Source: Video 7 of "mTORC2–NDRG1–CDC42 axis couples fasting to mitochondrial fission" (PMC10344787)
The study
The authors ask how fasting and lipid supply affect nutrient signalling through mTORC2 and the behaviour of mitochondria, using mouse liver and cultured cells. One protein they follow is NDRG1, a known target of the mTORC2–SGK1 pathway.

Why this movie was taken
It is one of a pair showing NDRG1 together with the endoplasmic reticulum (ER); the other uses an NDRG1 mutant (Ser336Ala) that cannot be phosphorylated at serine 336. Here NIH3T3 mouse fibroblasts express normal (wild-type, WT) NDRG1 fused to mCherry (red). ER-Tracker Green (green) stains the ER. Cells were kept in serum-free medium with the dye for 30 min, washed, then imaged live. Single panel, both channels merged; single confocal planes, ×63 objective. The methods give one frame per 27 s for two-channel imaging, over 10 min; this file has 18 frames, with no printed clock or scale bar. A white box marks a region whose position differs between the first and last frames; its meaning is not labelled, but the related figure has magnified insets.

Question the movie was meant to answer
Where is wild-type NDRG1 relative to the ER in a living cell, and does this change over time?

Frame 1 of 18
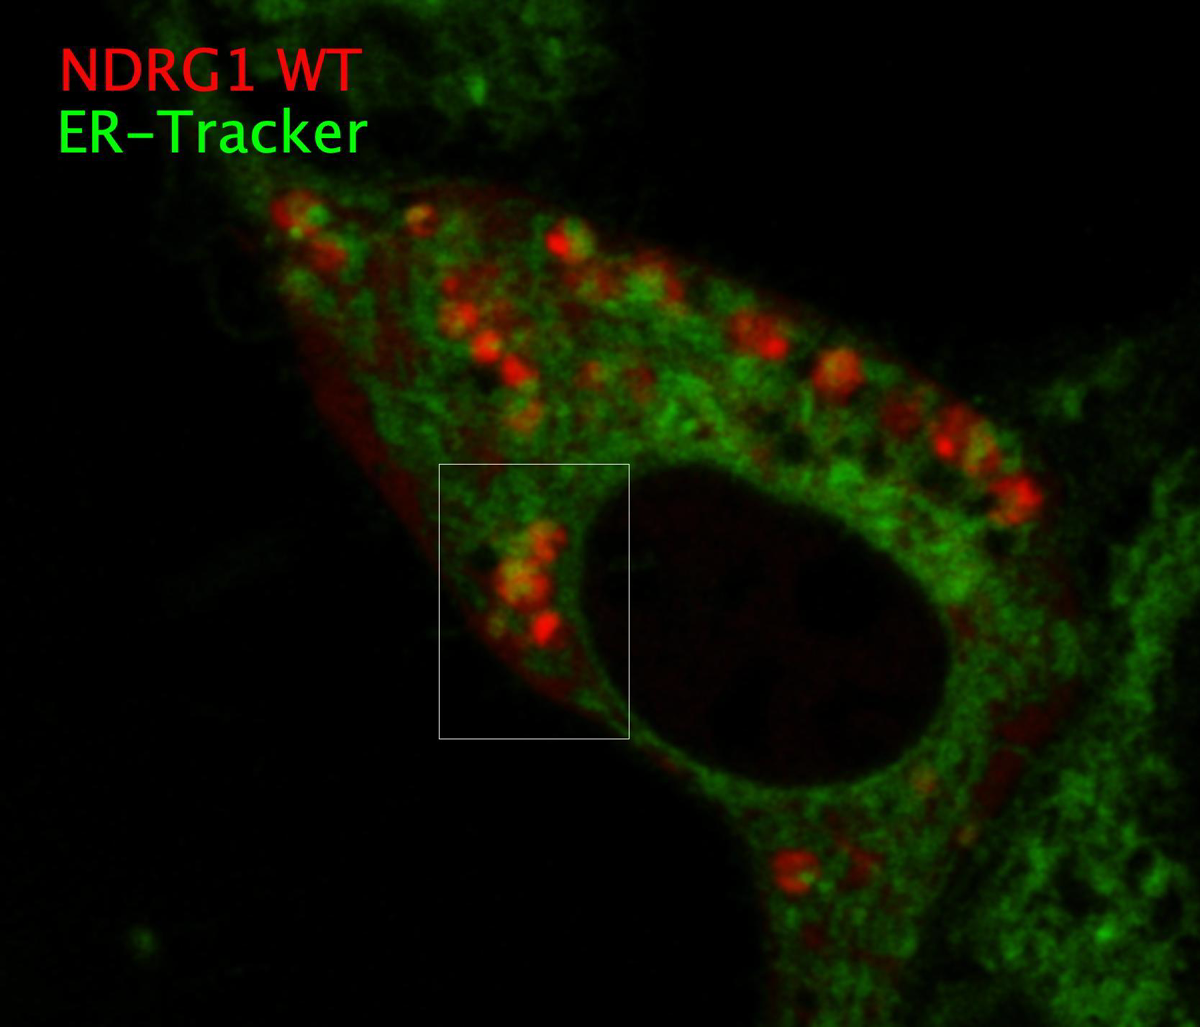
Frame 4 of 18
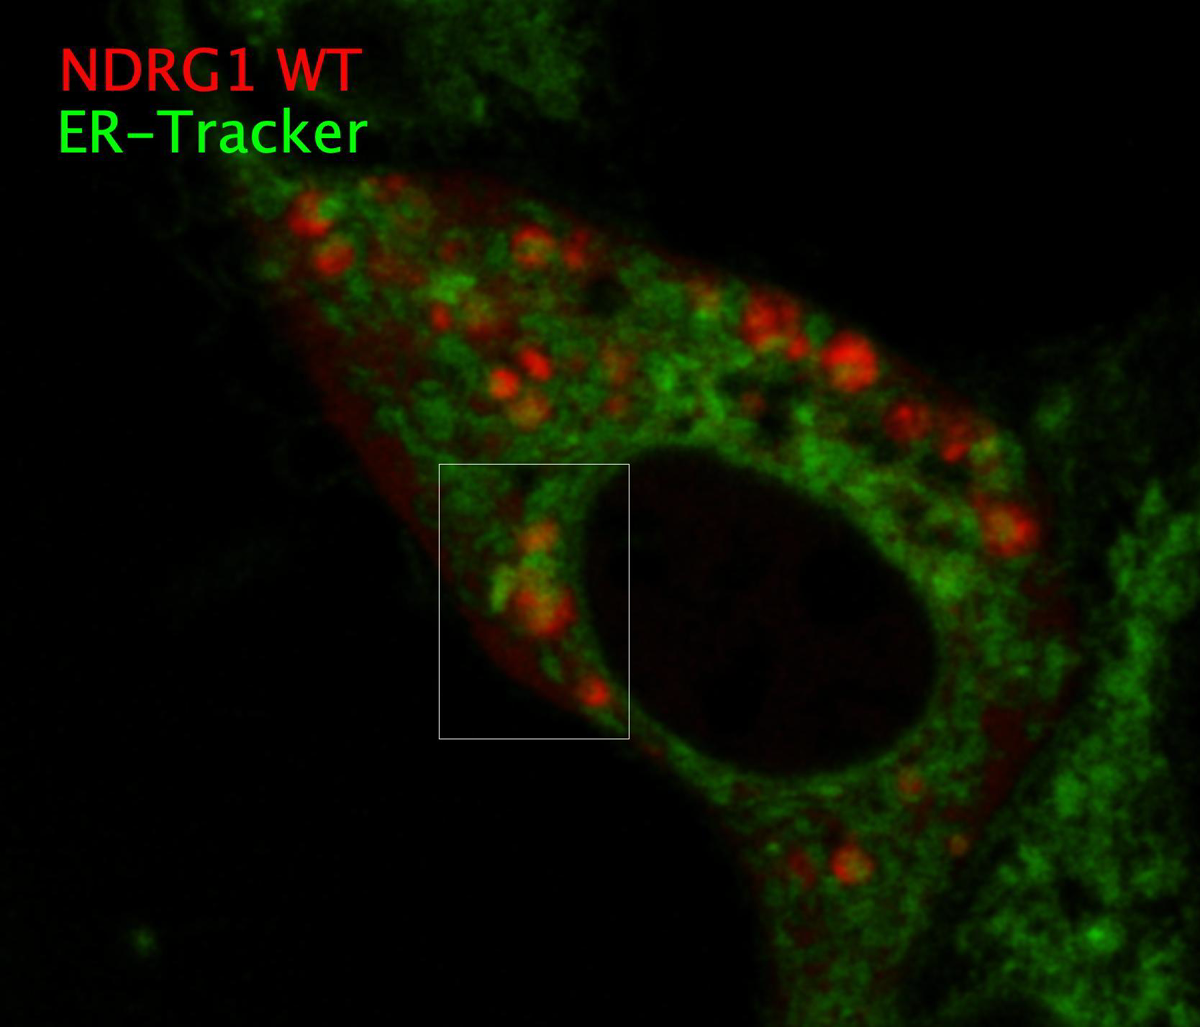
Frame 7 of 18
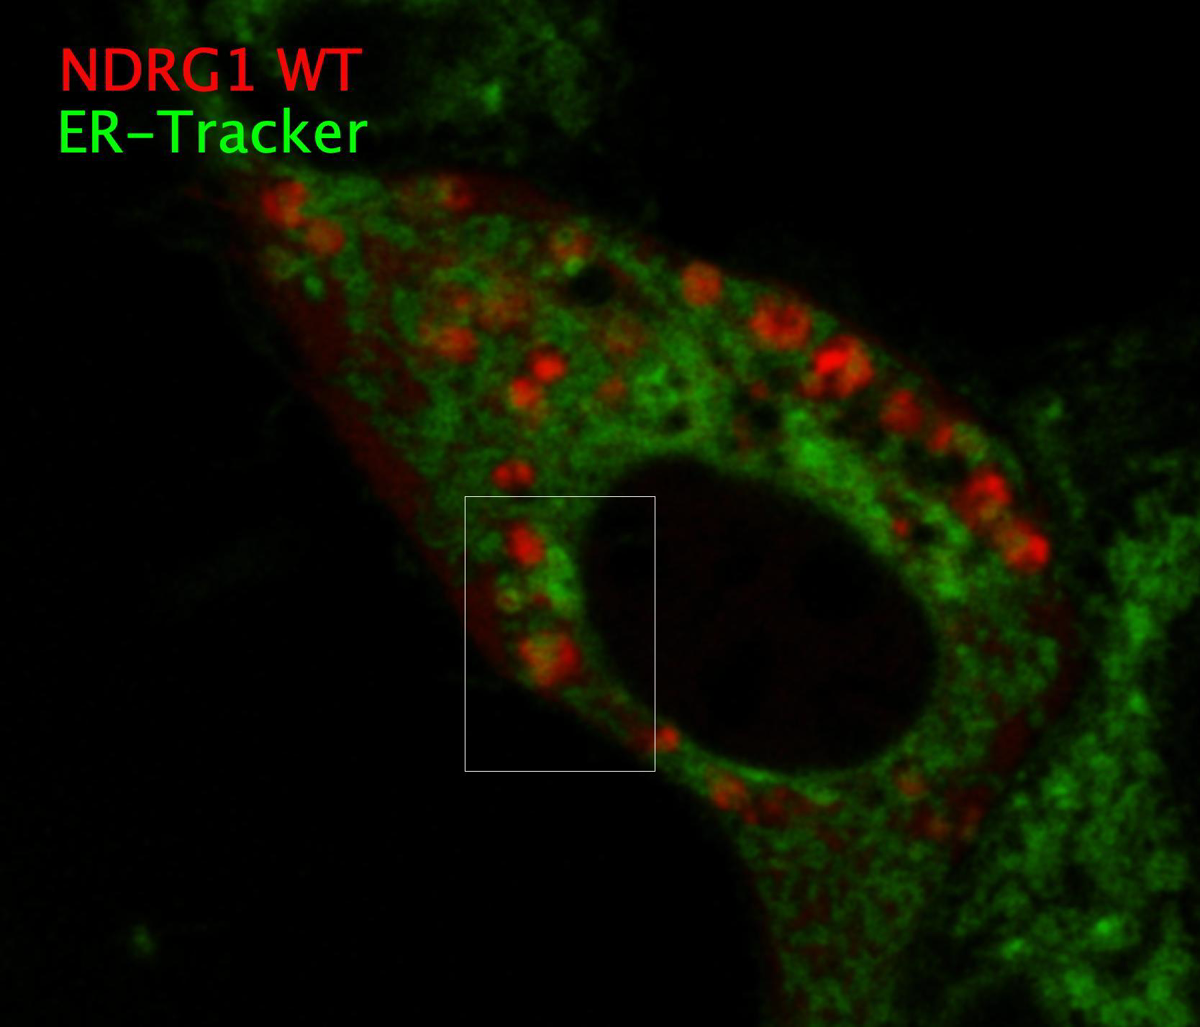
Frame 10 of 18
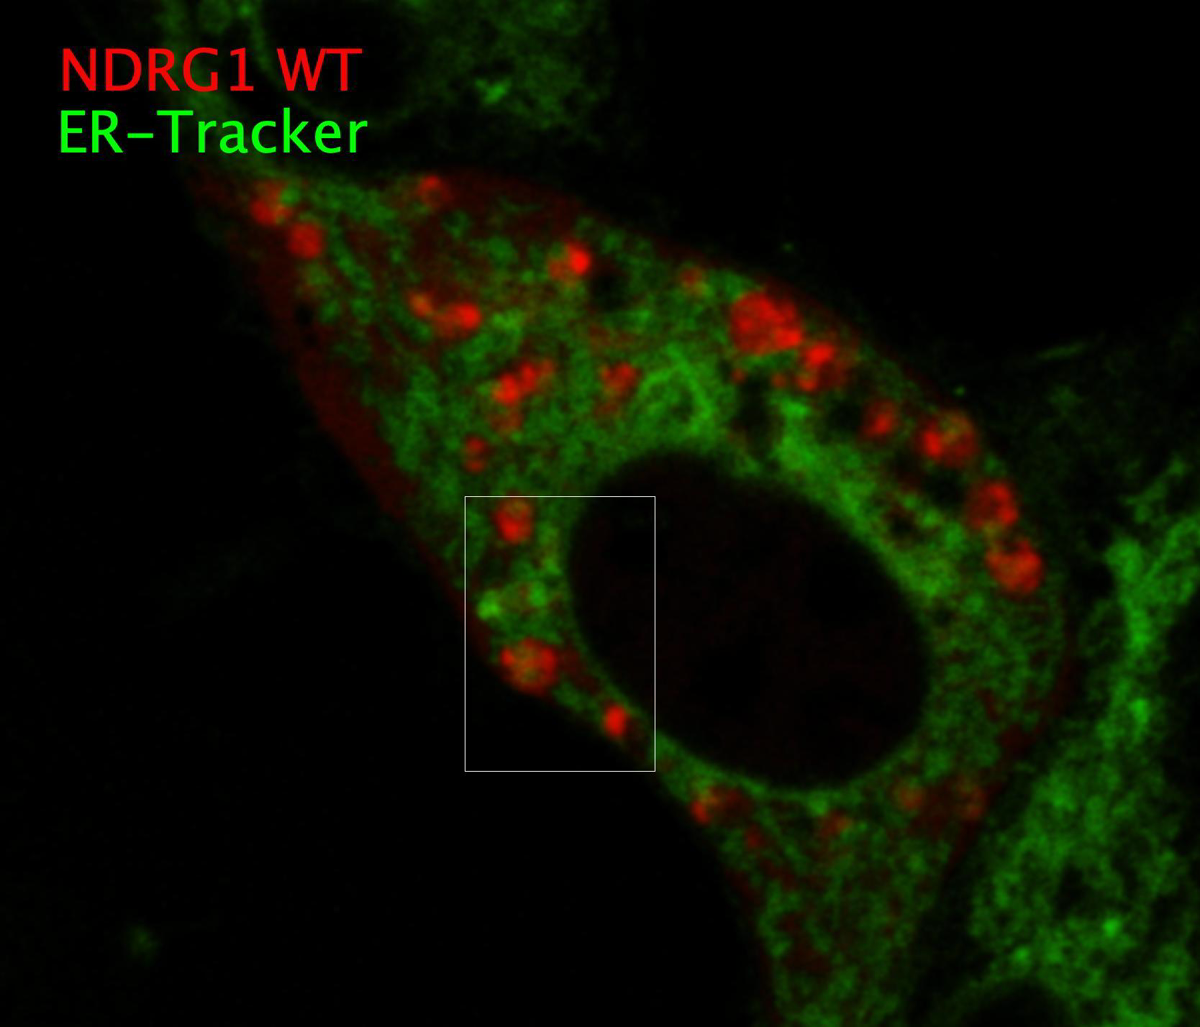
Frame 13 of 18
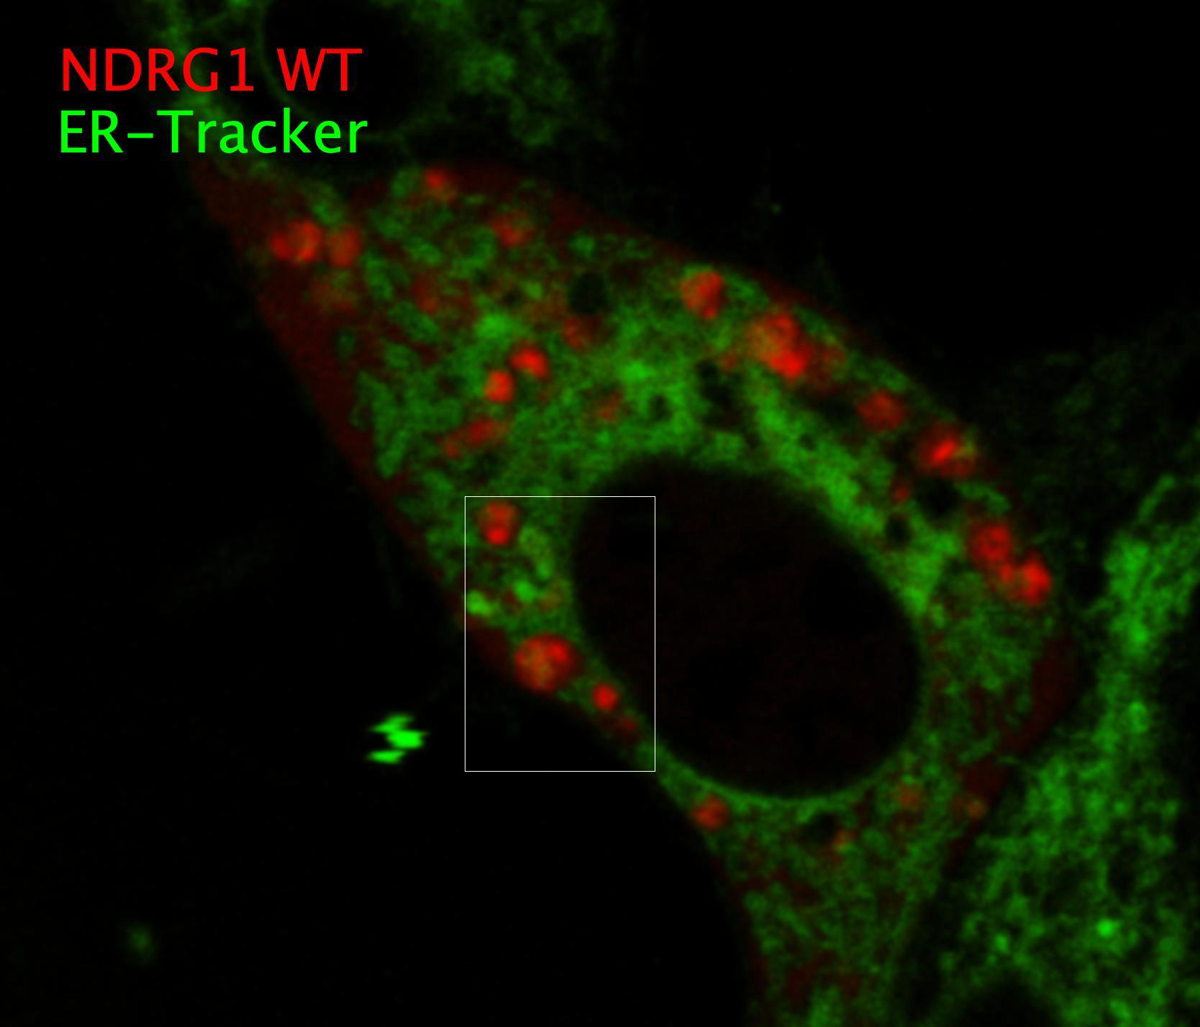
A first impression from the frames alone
NDRG1 bodies lose ER-Tracker signal while the surrounding ER brightens. Seen: several bodies start with mixed NDRG1 and ER-Tracker patches and become almost purely NDRG1-positive, mostly between frames 4 and 10. Earlier notes put the fall at about a third across bodies and more in the large one, without loss of its NDRG1, while ER outside them brightened. Whole-field bleaching does not explain opposite trends. Inference: the bodies may lose ER contact or enclosed ER, or hold dye or autofluorescent material in a compartment that cannot refill from the ER and so washes out or bleaches. A change in lumen acidity could also quench the signal. The authors' question is about NDRG1 relative to ER, so the source of this overlap matters.

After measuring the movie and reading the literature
Green ER dye fades inside some NDRG1 bodies
In one cell, green ER dye pooled over the NDRG1 bodies falls by about a third while their NDRG1 stays, and in the one body followed throughout the green is a patch that travels with the body and fades by about 60%; why it fades was not tested.

The cause of the fading is untested: dose and time run together, and there is no lysosome marker, unstained cell or z-stack. Nor does the fading repeat clearly in the only other ER-Tracker movie. What follows concerns one cell.

The movie asks where wild-type NDRG1 lies relative to the ER. NDRG1-mCherry sits in round bodies, many looking orange-yellow at first. Pooled over bodies, green falls from 42 to 28 by frame 10 and stays there while red holds. Bodies begin at the green level that chance overlap gives and end about three standard deviations below it. The ER outside brightens, but mostly after frame 8, and an untagged neighbour brightens too.

Body by body, the picture is mixed. Of 31 followed tracks, 10 lost more than 15% of their green, 5 gained and 16 stayed flat; of six that began bright, five lost it. Loss is thus a property of some bodies, and bright starters are open to regression to the mean.

The large body by the nucleus is the clearest case. Its green drops from 61 to 23 with no loss of red or area. The green is a patch inside the red outline. In 11 of 12 frame steps the patch matches itself better in the body's own frame than at its old position; on the largest jump the correlations are 0.85 and -0.07. In this body a fixed strand of ER above or below is unlikely. For other bodies, changing overlap remains possible.

The simplest reading is a closed store of dye or dyed membrane that the ER does not refill and that bleaches, leaks or is quenched. Degradation of engulfed ER remains possible: an ER dye dimming in lysosomes is known, over hours and after photodamage. Off-target BODIPY in lysosome-related organelles is known in worms. Against one common bleaching rate, pooled and large-body decay times differ.

In the Ser336Ala movie pooled body green falls 22%, but body-by-body links show no early loss (66 fell, 58 rose). Video 6 bodies with MitoTracker do not fade, though gain is unknown; Videos 10 and 12 show general bleaching or are confounded.

The paper marks this body as an NDRG1-ER contact to 297 s and plots a slight wild-type drift without comment. The message is a caution: in this body the marked overlap is at least partly a fading internal patch. Varying laser dose against time, with LAMP1 and an encoded ER marker, would separate bleaching from clearance.

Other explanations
1. Biological clearance of engulfed ER or lipid (micro-ER-phagy/ERLAD), about 18%. For: internal patch, serum-free cells, unequal fading between bodies. Against: loss begins at frame 1, no uptake event seen, no marker; the known example takes 1-2.5 h.
2. Changing overlap with ER above or below, bodies moving through the plane, or focus change, about 17%. For: single plane; bodies at chance level in frame 1; mixed single-body results; green abuts an ER mass in frames 1-5; green sharpness falls after frame 10. Against: in the large body the patch follows the body, with stable area and red. This rival is excluded only for that body's patch, not for the others.
3. Autofluorescence or green-emitting mCherry bleaching, about 10%. For: fits a non-refilling pool. Against: Video 6 bodies have about 12 units of green and do not fade, but gain is unknown; no unstained control exists.
4. Whole-field bleaching, rescaling, saturation or repeated frames: do not explain opposite trends within frames.
5. Regulated loss of NDRG1-ER contact: not supported in the large body, whose green is inside its outline and whose surrounding ER remains.

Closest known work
Nearest, PMC9362766 (opened): an ER dye that induces ERLAD on irradiation; ER-derived puncta fuse with LysoTracker and then weaken. Same: ER-dye signal dimming in bodies. Differs: deliberate photodamage, lysosome marker, 60-150 min, no NDRG1.
PMC11530801 (opened): BODIPY also stains lysosome-related organelles in worms; no fading in the passages read.
PMC9373304 (opened): compartment-specific bleaching separates green dyes from autofluorescence; other dyes.
PMC3931630 (opened): mCherry fusion artefacts in lysosomes.
PMC6487035 (opened): cites NDRG1 links to vesicle transport and LDL uptake.
Left as new: only the observation that, in one NDRG1-WT cell, ER-Tracker inside some NDRG1 bodies fades over minutes with NDRG1 retained. Searches found no paper reporting it; they cover open titles and abstracts only.

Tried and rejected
First automatic tracks were noisy: of 13 long ones in a check, 9 fell, 2 rose, 2 flat, any size of change; their kinetics not used. First automatic follow of the large body drifted off, redone. Stricter linking gave the less favourable counts now reported. Whole-image red-green correlation is weak: near zero early, about -0.07 late; MitoTracker exclusion reads -0.16 in the same test, and Ser336Ala stays slightly positive. Within-body red-green correlation in the large body wanders from -0.38 to +0.42 and decides nothing. No clear size dependence. No WT-versus-mutant claim: one cell each, different ER brightness.

